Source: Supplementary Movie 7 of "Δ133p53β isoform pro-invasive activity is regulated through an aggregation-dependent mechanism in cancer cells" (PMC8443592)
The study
The authors express Δ133p53β, a shortened form of p53, and isoforms of the related protein p63 in human cancer cell lines, alone or together, and examine how the proteins behave and how the cells look, migrate and invade.

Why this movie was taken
It is one of a set of six (Movies 4-9) of MCF-7 human breast cancer cells, described as weakly to moderately invasive. The set covers mock transfection, EGFP-Δ133p53β, ΔNp63α, ΔNp63γ, and Δ133p53β with each p63 isoform. Here the cells were transfected with ΔNp63γ alone. Single-panel greyscale DIC (transmitted light) view; no fluorescent marker is shown, so transfected cells cannot be told from untransfected ones. Filmed from 4 to 20 h after transfection; the methods give one image every 10 min (100 frames). No clock or scale bar is visible in the frames supplied.

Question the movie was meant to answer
How do the shape, cell-cell contacts and movement of MCF-7 cells behave over time when ΔNp63γ is expressed alone?

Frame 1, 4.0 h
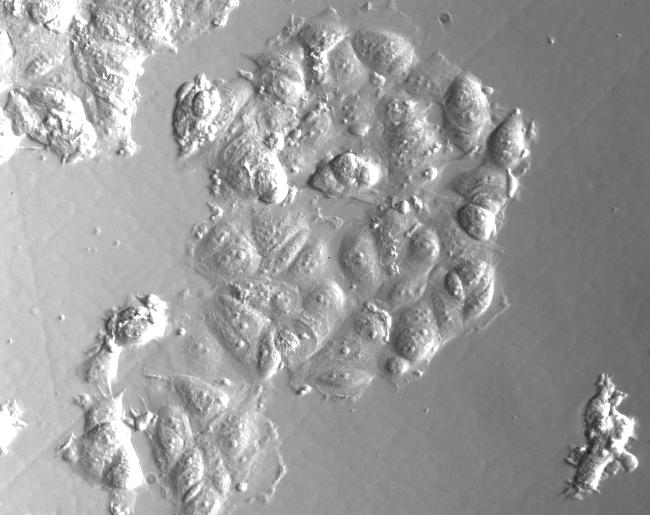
MCF-7 cells are luminal breast cancer cells that keep much of their epithelial character. From other work, E-cadherin junctions coupled to actin hold them in cohesive islands, while cells at the island rim push out lamellipodia; movement depends on the balance between that protrusion, grip on the substrate and neighbour adhesion. ΔNp63γ lacks the full N-terminal transactivation domain and the long α tail, but keeps the DNA-binding domain, so it can occupy p53/p63 target genes and shift their expression. The experiment asks whether this alone loosens contacts or alters shape and motility. At 4 h the protein has probably only begun to accumulate, so this frame is close to a starting state, and any given cell may be untransfected.

The cells are now mostly cohesive: the large central island is a continuous sheet of well-spread cells, flat enough to show nuclei and nucleoli, with thin lamellae along its free margin. A neighbouring island has a broad, ruffled edge, suggesting active protrusion. Other cells are less spread: thick, rounded cells sit on or within the sheet, and a separate clump is contracted and knobbly. These could be poorly attached, dividing or stressed by transfection; one frame cannot decide.

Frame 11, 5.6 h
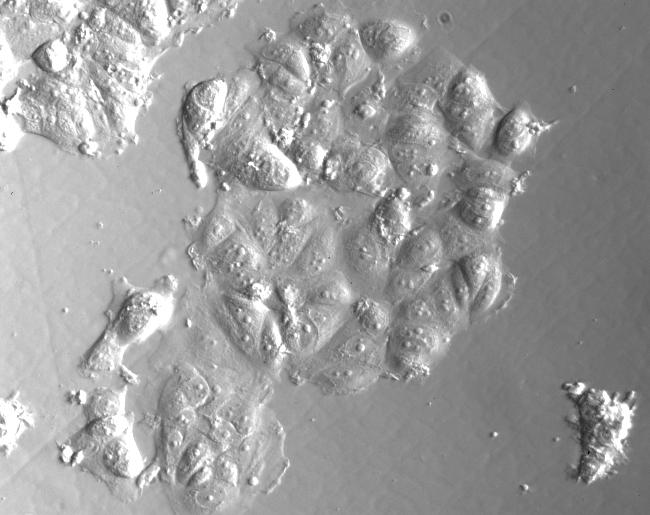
The cells hold their sheet together while several poorly spread cells flatten, so the balance is shifting toward substrate grip and neighbour contact. In the central island, the lobed, thick body flattens mostly between about 4.5 and 4.8 h, leaving a spread cell beside a smaller rounded one. Such a fast collapse of lobes suggests that cortical contraction relaxed while adhesions formed; re-spreading after division is possible, but no chromosome separation is visible.

The knobbly cell between the islands also becomes smoother and broader, and the neighbouring upper island fills the cleft along its margin. One cell on the central island's flank stretches out a narrow process but does not leave. The isolated clump keeps changing shape without spreading, so it remains contractile.

Cells shuffle locally, yet the island neither scatters nor migrates as a unit. Recovery from transfection stress probably explains this better than ΔNp63γ-driven transcription, which has had little time to act; the mock movie would be needed to tell.

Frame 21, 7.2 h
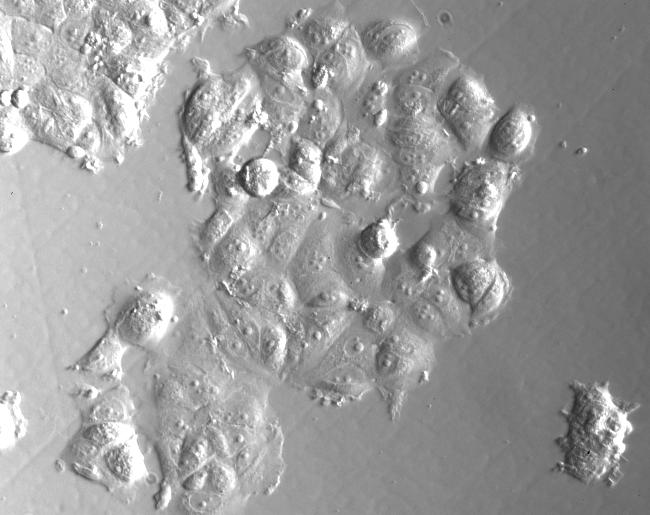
Two places inside the central island now lose their spread shape, so the trend toward flattening noted earlier does not hold for every cell. The long, thick body in the upper part resolves between 6.1 and 6.4 h into two overlapping cells, one of them already outlined with its own nucleus at 6.1 h; by 7.1 h one is a smooth sphere and its partner looks flatter. Further in, a granular cell draws into a taut wedge by 6.7 h, then a ball by 6.9 h, still tethered by thin fibres while bare substrate opens beside it. Actomyosin tension probably rounded these cells as adhesions were released. Mitotic entry fits the smooth sphere; early death or stress fits the rough ball better, but neither shows chromosomes or fragmentation.

Neighbours stay joined around these small gaps, so contact loss is local. At the rim, the flank cell withdraws its process and becomes a smooth oval, the upper-left cell spreads, and a spike extends from the lower margin. No cell escapes, and these mixed behaviours cannot be assigned to ΔNp63γ.

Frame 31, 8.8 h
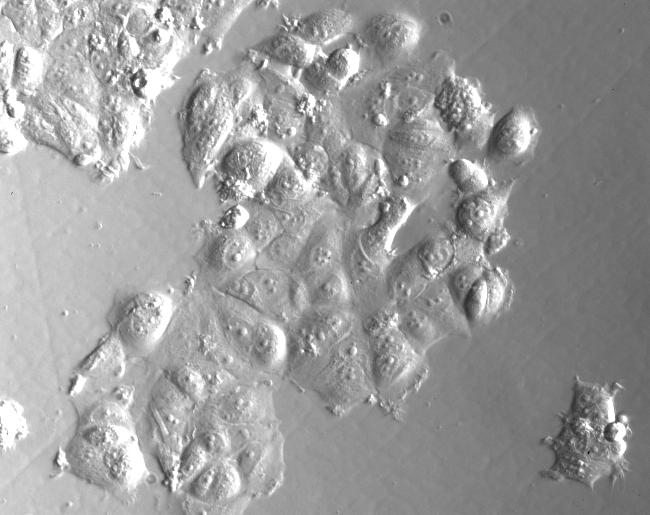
A cell on the right flank divides, so cells in this culture are still cycling. It compacts by 8.2 h, is a smooth sphere at 8.4 to 8.5 h and two equal, pinched bodies at 8.7 h; by 8.8 h they form one smooth oval, so complete cytokinesis is unproven. The earlier smooth sphere probably divides too: at 7.7 h two angular, apposed bodies take its place, and by 7.9 h they have flattened into a dome and a thin region that cannot be told from the neighbours.

The rough ball lengthens into a thick column by 8.0 h, anchored at both ends with a concave free edge along the gap. That edge suggests actomyosin tension between adhesions, and the re-extension argues against early death. The gap beside it does not close.

Contraction lasts in another cell: a flat cell on the left margin draws into a taut spindle on retraction fibres by 7.4 h and is a small rough ball from 8.2 h. One near the upper right margin goes from spread to densely knobbly between 8.5 and 8.8 h, probably by cortical blebbing from high contractility or early apoptosis. The isolated clump flattens partly.

The sheet still holds, with no cell escaping; any ΔNp63γ effect needs the mock comparison.

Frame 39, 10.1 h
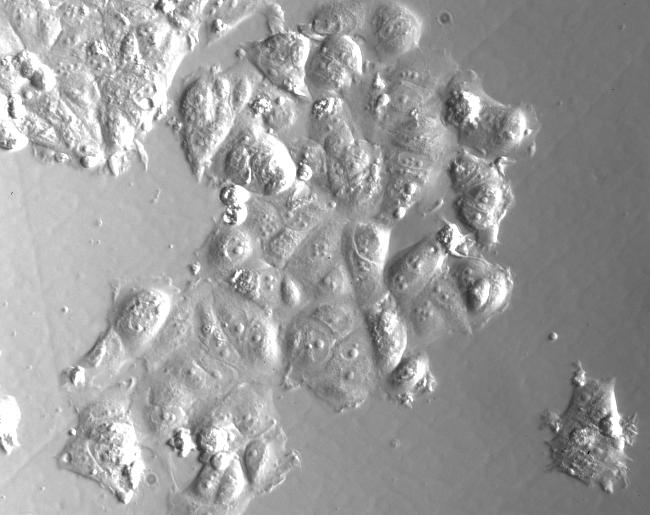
Tension across the small internal gap now exceeds what some adhesions can hold, and the gap opens further. The column-like cell stays stretched until about 9.7 h, then by 10.0 h has lost its upper anchor and pulled back into a broad, thicker cell with a visible nucleus. That abrupt shortening probably reflects actomyosin recoil after an adhesion failed, so the recovery I described earlier held at only one end. Across the gap, a flat bridging region narrows from about 9.3 h into a granular knot with thin strands, leaving the right-flank cells joined by less material.

Other cells regain spread form: the smooth oval left by the right-flank division becomes angular by 9.2 h and flattens against its neighbour by 9.5 h, with no second daughter distinguishable, so the pair may overlap or may not have separated. The knobbly cell shrinks to a rough mass while the adjacent margin oval extends toward it; apoptosis remains possible but unproven. At the lower margin, a spread cell thickens beside a rounding, knobbly one. Two rough balls persist on the left margin.

Contacts loosen locally, yet no cell escapes; ΔNp63γ, ordinary tension and transfection stress remain indistinguishable.

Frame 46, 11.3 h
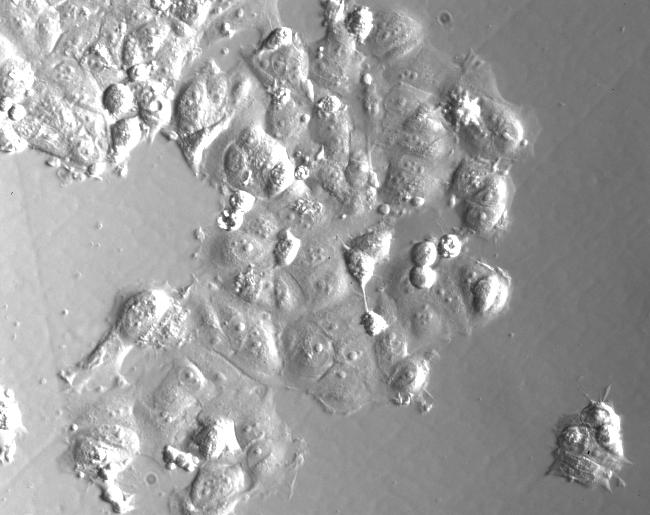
One cell on the gap's right side now divides, with every stage visible. It is spread, with visible nucleoli, until about 10.5 h, becomes a smooth sphere by 10.8 h, is furrowed at 11.1 h and is two equal daughters by 11.3 h. Known mechanisms fit: mitotic adhesion loss and cortical actomyosin tension round the cell, then a contractile ring cleaves it. So this cell, transfected or not, can still cycle.

The granular knot beside it takes a different course: it pulls off its neighbour on a thin stalk, rounds up and becomes a vesiculated ball, which favours cell death, though no marker confirms it.

The former column cell keeps contracting, its lower end thinning by 10.8 h to a taut thread tied to a knobbly ball; contact there is nearly lost. Elsewhere the upper dome flattens and the right-margin cell broadens its lamella, while the neighbouring island's lower tip rounds up after 11.1 h. The main sheet holds, without cells escaping.

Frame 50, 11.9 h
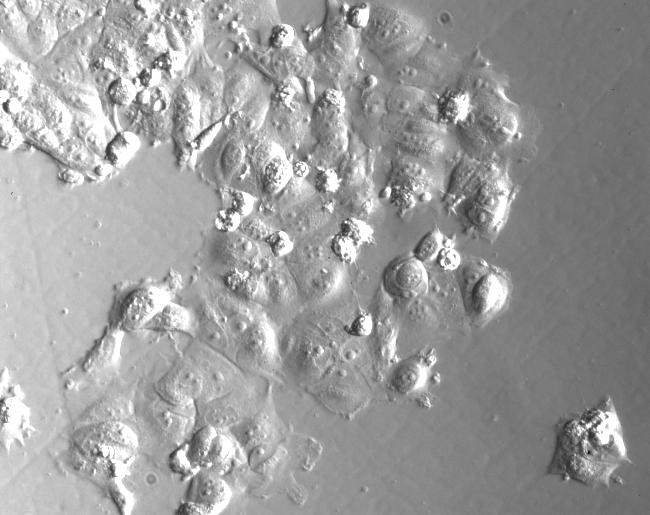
The new daughters leave mitosis and rebuild their adhesions, but unequally. By 11.4 h they have drawn apart with a narrow connection between them; the lower daughter spreads quickly into a rounded, flat cell with a visible nucleus by 11.8 h, while the upper stays a small oval beside the vesiculated ball. The connection, probably a midbody bridge, is still visible at 11.8 h and hard to make out at 11.9 h, so abscission is unproven.

The two upper islands meet in this interval. A thin, spread cell of the neighbouring island reaches the central island's flank at about 11.4 h and lies along it by 11.9 h, so the cleft closes by advance of spread edge cells. Beside it, the neighbouring island's tip cell is a smooth sphere on retraction fibres from 11.4 h and elongates at 11.9 h, as in mitosis.

Across the gap, the former column cell breaks up into knobbly, blebbed lobes from 11.6 h, and its taut thread gives way by 11.8 h, leaving only faint strands. This now favours apoptosis over simple recoil, without a marker to confirm it. Another granular cell farther up balls up between 11.6 and 11.9 h. Contact loss is thus spreading through the island interior by shrinking cells, while the living edges join; ΔNp63γ's role stays untested.

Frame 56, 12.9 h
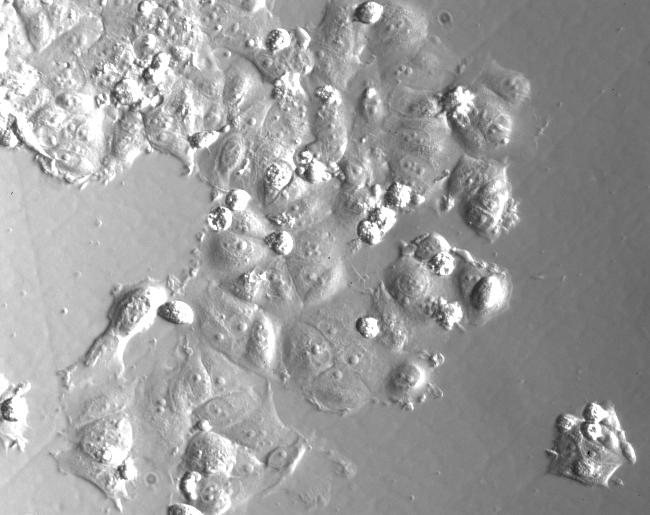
Another well-spread cell fails quickly, while a cell of the neighbouring island divides. The failing cell, between the lower daughter and the right-flank cell, still shows its nucleoli at 12.1 h, is granular and contracted by 12.2 h and a knobbly ball by 12.4 h, leaving bare substrate beside a flat, nucleated neighbour that stays spread. Fast adhesion loss with cortical blebbing again favours apoptosis, without proof. The granular cell at the gap's upper edge also balls up, and the former column cell's remnant is drawn against it by about 12.7 h.

In the neighbouring island, the smooth sphere at the tip is two bodies by 12.1 h; both flatten from 12.2 h and are broad by 12.6 h. Division there adds cells to the edge where the islands have just joined.

The gap's daughters are recovering: the lower one flattens, while the upper one spreads, re-compacts around 12.4 h, then flattens by 12.9 h beside a slender process near the flank cell. Their inequality was thus largely one of timing.

A cell bulges from the upper right margin but stays attached. At the lower left, a flat cell contracts along a taut, concave edge into a small granular oval, more like adhesion loss than mitotic rounding. Loss and repair coexist without scattering; ΔNp63γ cannot be credited with either.

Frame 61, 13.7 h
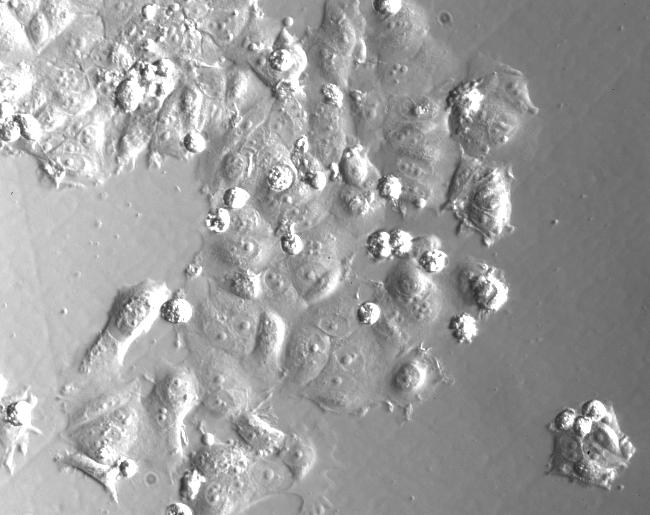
The right-flank cell is now the next to fail, so the loss keeps moving through the gap's edges. It holds a smooth dome within a spread skirt until about 13.2 h, erupts into knobs by 13.4 h and is a contracted, rough ball by 13.7 h. Rapid cortical blebbing with loss of adhesion again favours apoptosis, unproven. The knobbly ball beside it drifts clear of the group, probably as passive displacement of a dying cell rather than escape by migration.

The two balled cells at the gap's upper edge lose their hold there by 13.1 h and end up against the upper daughter, perhaps towed by a remaining strand; the lower daughter stays flat.

Living cells also pull back. The lower sheet's taut margin retracts after 13.2 h, one of its cells thickens and another narrows to a tail, so contacts loosen there too. Higher up, an interior cell rises into a smooth dome. The isolated clump, by contrast, flattens enough to show nuclei. Most of the sheet holds, and ΔNp63γ's contribution remains unresolved.

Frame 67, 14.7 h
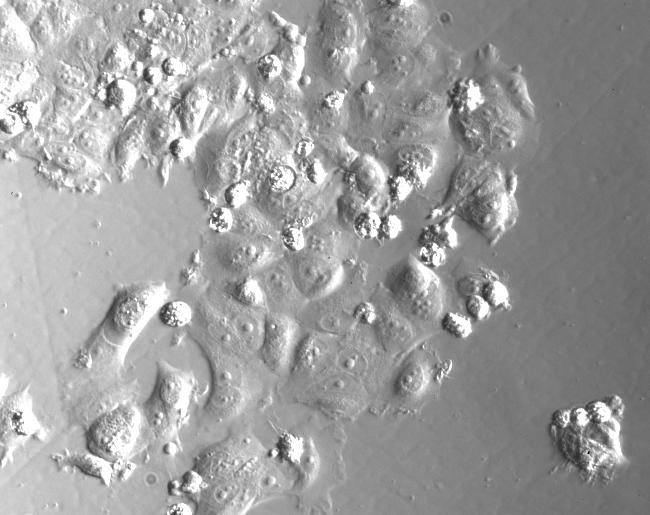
The gap keeps losing contact at its edges, now including the upper daughter. That daughter flattens between the dying balls at about 14.2 h, narrows by 14.5 h and is a knobbly mass beside the vesiculated ball by 14.7 h. Its early recovery therefore did not last; contraction alone and early apoptosis both fit this shape. The row of balls parts at the same time: two end up against the gap's upper edge, while the rest lie beside a thin process from the right-margin cell, which may be pulling on them.

A spread cell at the gap's upper right turns knobbly within minutes, between 14.2 and 14.3 h. The failing right-flank cell separates into lobes.

Farther down, one cell balls up by 14.2 h and the sheet's free edge draws into a smooth concave arc, leaving bare substrate between the main sheet and the lower group. Actomyosin tension around lost contacts probably drives this retraction. The interior dome lowers enough to show its nucleus again, so it was not entering mitosis. The lower daughter survives. Separation still comes from death and retraction rather than migration.

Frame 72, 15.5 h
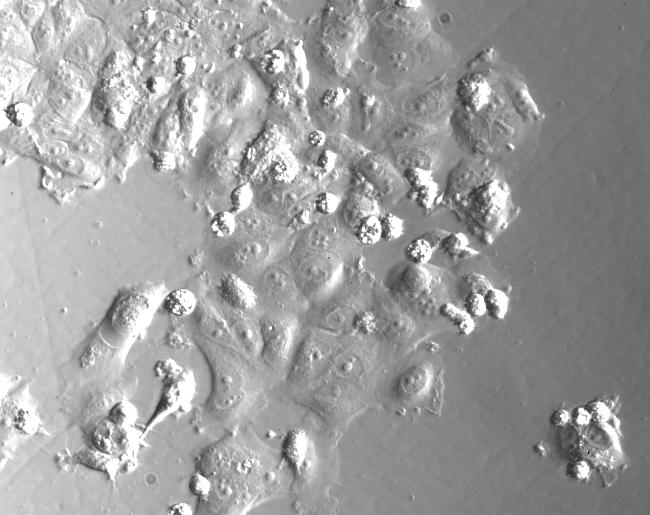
Contraction now reaches cells well away from the gap, but one of the rounding cells there is probably dividing. In the lower-left group, one spread cell narrows by 14.8 h and is knobbly by 15.0 h, and by 15.5 h hangs by a tapered tail from its neighbour. The neighbour behaves differently: it rounds into a smooth ovoid on retraction fibres by 14.8 h, stays compact through 15.3 h, and at 15.5 h a second smooth, rounded body stands beside the first. Smooth rounding followed by a paired outline fits mitosis better than blebbing, although granular material lies over it.

Inside the island, a broad granular cell holds its spread shape until about 15.0 h, then draws into a rough wedge around the vesiculated ball on or within it. Actomyosin contraction with adhesion loss explains this cell and the knobbly one; apoptosis is probable, but unproven.

The right-margin cell withdraws its thin process by about 15.0 h, then roughens centrally while keeping a skirt. The balls near it shift against the lower daughter, as if a tether had released.

What appears to be the upper daughter re-extends a curved, pointed process by 15.3 h, so its contraction was reversible. Below the sheet, another knobbly cell becomes smoother and elongated. The flat core stays joined, and the lower daughter survives.

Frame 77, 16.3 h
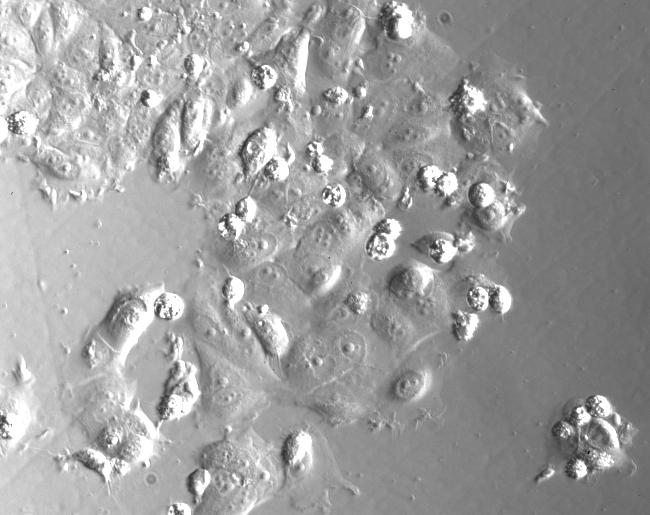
The lower-left group completes what looks like a division, while cells on and between the sheets keep contracting. The rounded cell there is two smooth, apposed wedges by 15.6 h, and both flatten by 16.1 h into broad cells. Mitotic exit, with cortical tension falling and adhesions re-forming, explains this spreading better than rescue of a blebbing, dying cell.

The right-margin cell blebs strongly until about 15.8 h; by 16.0 h a smooth ball sits beside a flatter, nucleated cell with spiky retraction remnants, so the roughening may have involved two cells. The knobbly cell at the gap's upper right resolves into two balls. The broad granular wedge shrinks to an oval and a ball, uncovering flat neighbours. Deeper in the lower sheet, one spread cell compacts after 16.0 h. Actomyosin contraction with adhesion loss fits these changes; apoptosis remains probable but unproven.

Recovery without division is also visible. The sheet's concave edge near the lower group relaxes and spreads after 16.0 h, perhaps as lamellipodial protrusion overcomes tension. The presumed upper daughter stretches, then becomes a spindle beneath a neighbouring ball. A cell below the sheet extends a thin process but stays put. The lower daughter survives, without scattering.

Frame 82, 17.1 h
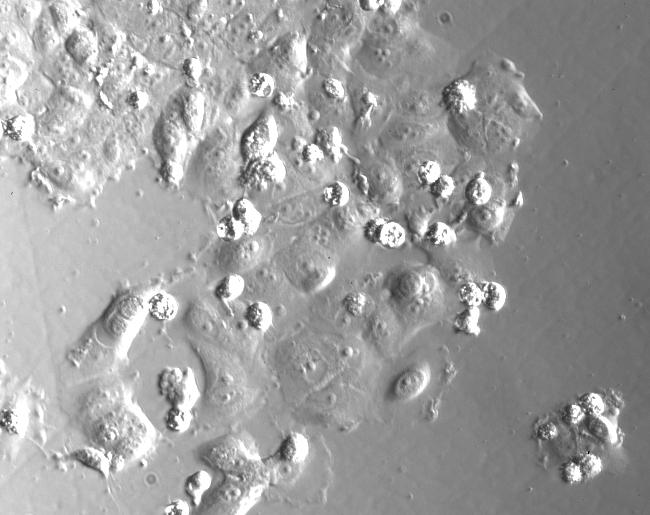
The surviving sheet stays joined while more spread cells lose their grip, this time near the lower group too. In the lower sheet, the granular, elongated cell collapses into a knobbly ball by 16.4 h, then becomes smoother. Nearer the gap, another cell draws in after 16.8 h, first on fine retraction fibres, then by 17.1 h on a beaded tail. Actomyosin contraction outpacing adhesion probably explains both; apoptosis remains unproven.

Below the sheet, a broad cell narrows from about 16.8 h, with taut edges and bare substrate around it. Its neighbour withdraws the long process, so that extension did not lead to migration.

The presumed upper daughter loses its spindle form by 16.6 h, leaving its fate uncertain among the balls, which pivot and are probably dragged passively.

Recovery continues: the upper right margin cell smooths into a broad sheet, and a domed cell below the gap spreads its skirt. No cell migrates away; ΔNp63γ's effect still needs the mock comparison.

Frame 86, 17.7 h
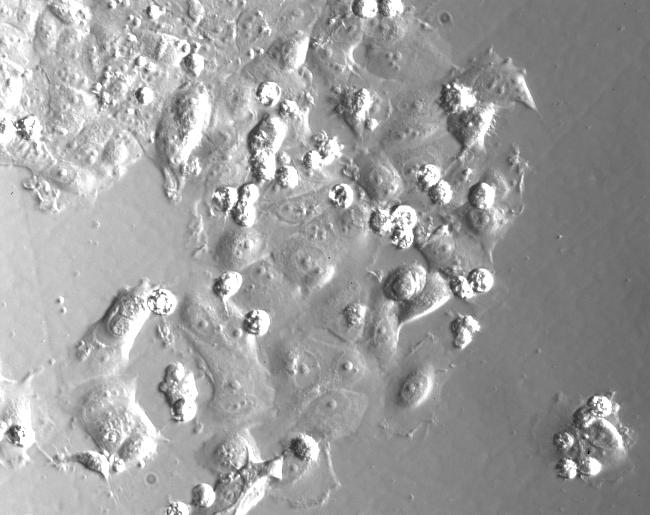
Cells that had just re-spread now contract again, so the recovery noted at 17.1 h in the upper right margin and below the gap was short-lived. At the margin, one cell pulls out of the broad sheet by 17.4 h into a taut wedge under the knobbly ball, and by 17.7 h hangs on fine retraction fibres; its outer neighbour stays spread with a drawn-out corner. Below the gap, the spread cell around the dome holds until 17.6 h, then draws within minutes into a thick, smooth-surfaced body with a concave edge. Recoil after adhesions failed and the start of mitotic rounding both fit that speed. A small granular cell higher up gathers into a fringed, rough mass.

Three balls near the gap line up by 17.6 h, then cluster, probably towed passively, while a flat, nucleated cell appears beside them, possibly re-spreading. The lower group grows strand-like as its cells shrink around remaining contacts.

The flat core stays joined, and no living cell visibly migrates away; death, reversible contraction and any ΔNp63γ effect remain inseparable.

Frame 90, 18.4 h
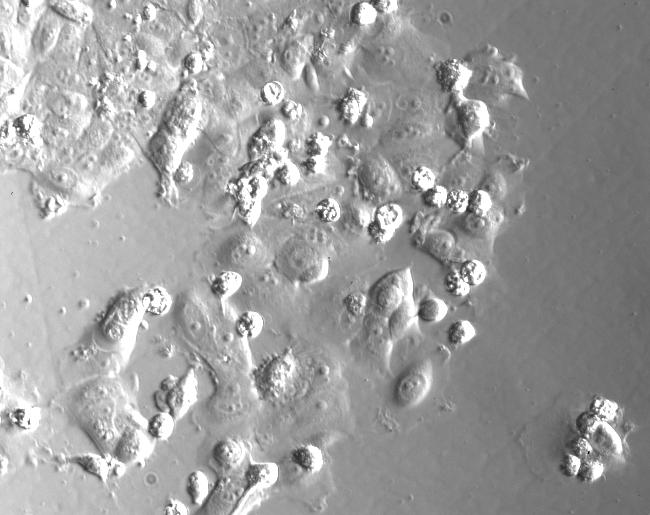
A cell below the gap divides. The thick body with the concave edge becomes a smooth oval on fine retraction fibres by 17.9 h, stays round at 18.1 h, and is two smooth, similar-sized bodies by 18.2 h. By 18.4 h one is still compact while its sister appears to flatten beneath the domed neighbour. The abrupt contraction at 17.7 h was therefore mitotic rounding, in which adhesions are released in a controlled way.

Rounding has another outcome deeper in the lower sheet: a broad, flat cell still spread at 18.2 h gathers into a rough, granular mass by 18.4 h, suggesting blebbing contraction and possibly early apoptosis.

Near the gap, one ball leaves its cluster, passes over the spread cell and joins a row of four by 18.4 h, probably towed passively. The margin wedge stays tethered. Between the lower groups, a knobbly cell tapers out, with a ball now beside it. Cycling, contraction and probable death coexist without scattering.

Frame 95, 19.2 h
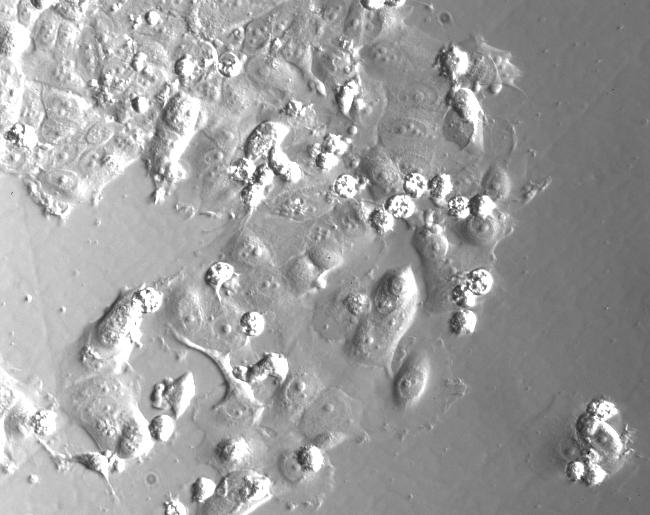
Another cell divides, this time beside the gap, so cycling continues among the survivors. It rises from a nucleated, fairly flat cell into a smooth dome by 18.5 h, stays compact through 18.9 h, is two similar-sized bodies at 19.0 h, and by 19.2 h both daughters are flattening side by side. Quick re-spreading suggests that integrin adhesions re-form as mitotic cortical tension falls. The compact daughter from the earlier division also elongates and flattens by about 18.7 h.

The granular cell in the lower sheet takes the other course: it is a knobbly ball by 18.5 h and a lobed body pressed against a neighbour by 19.2 h, making apoptosis more likely, still unproven. That neighbour's edges draw into a taut, branched strand, probably under actomyosin tension, while adjacent flat cells stay spread.

The margin wedge regains a flat skirt after 18.7 h, so its detachment was not final. The balls join into one longer row, probably passively; no living cell leaves.

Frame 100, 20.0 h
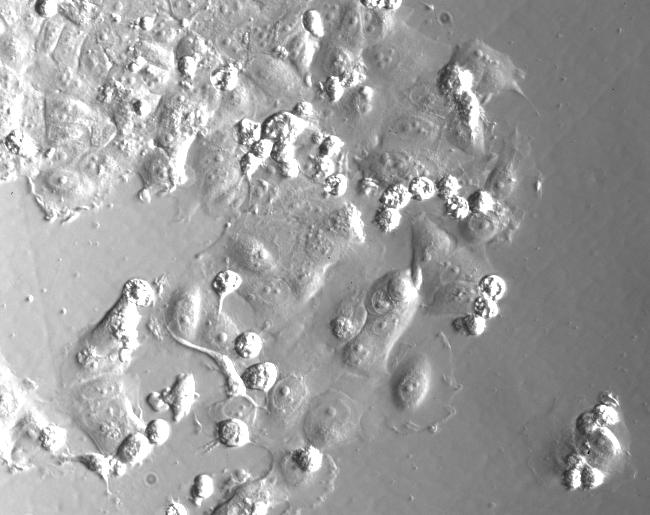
The new daughters settle back into the sheet, completing a successful division: both are flat by 19.4 h, and their outlines then merge into a low, broad sheet. Part of that flat region, toward the gap, thickens from 19.8 h into a rough, knobbly edge, so contraction continues beside fresh spreading. The domed cell on the right becomes linked to its upper neighbour by a smooth process by 19.7 h, while that neighbour loses its blebbed tip and flattens. This may be a new contact under tension, though which cell extended it is unclear.

In the lower sheet, a thick cell balls up on retraction fibres between 19.4 and 20.0 h, again probably actomyosin contraction outpacing adhesion. The margin wedge loses its skirt again, whereas the sheet's lower wedge partly flattens.

By 20 h the flat core remains cohesive and cycling, with losses by detachment and probable death, not by dispersal. ΔNp63γ's contribution cannot be judged without the mock movie.

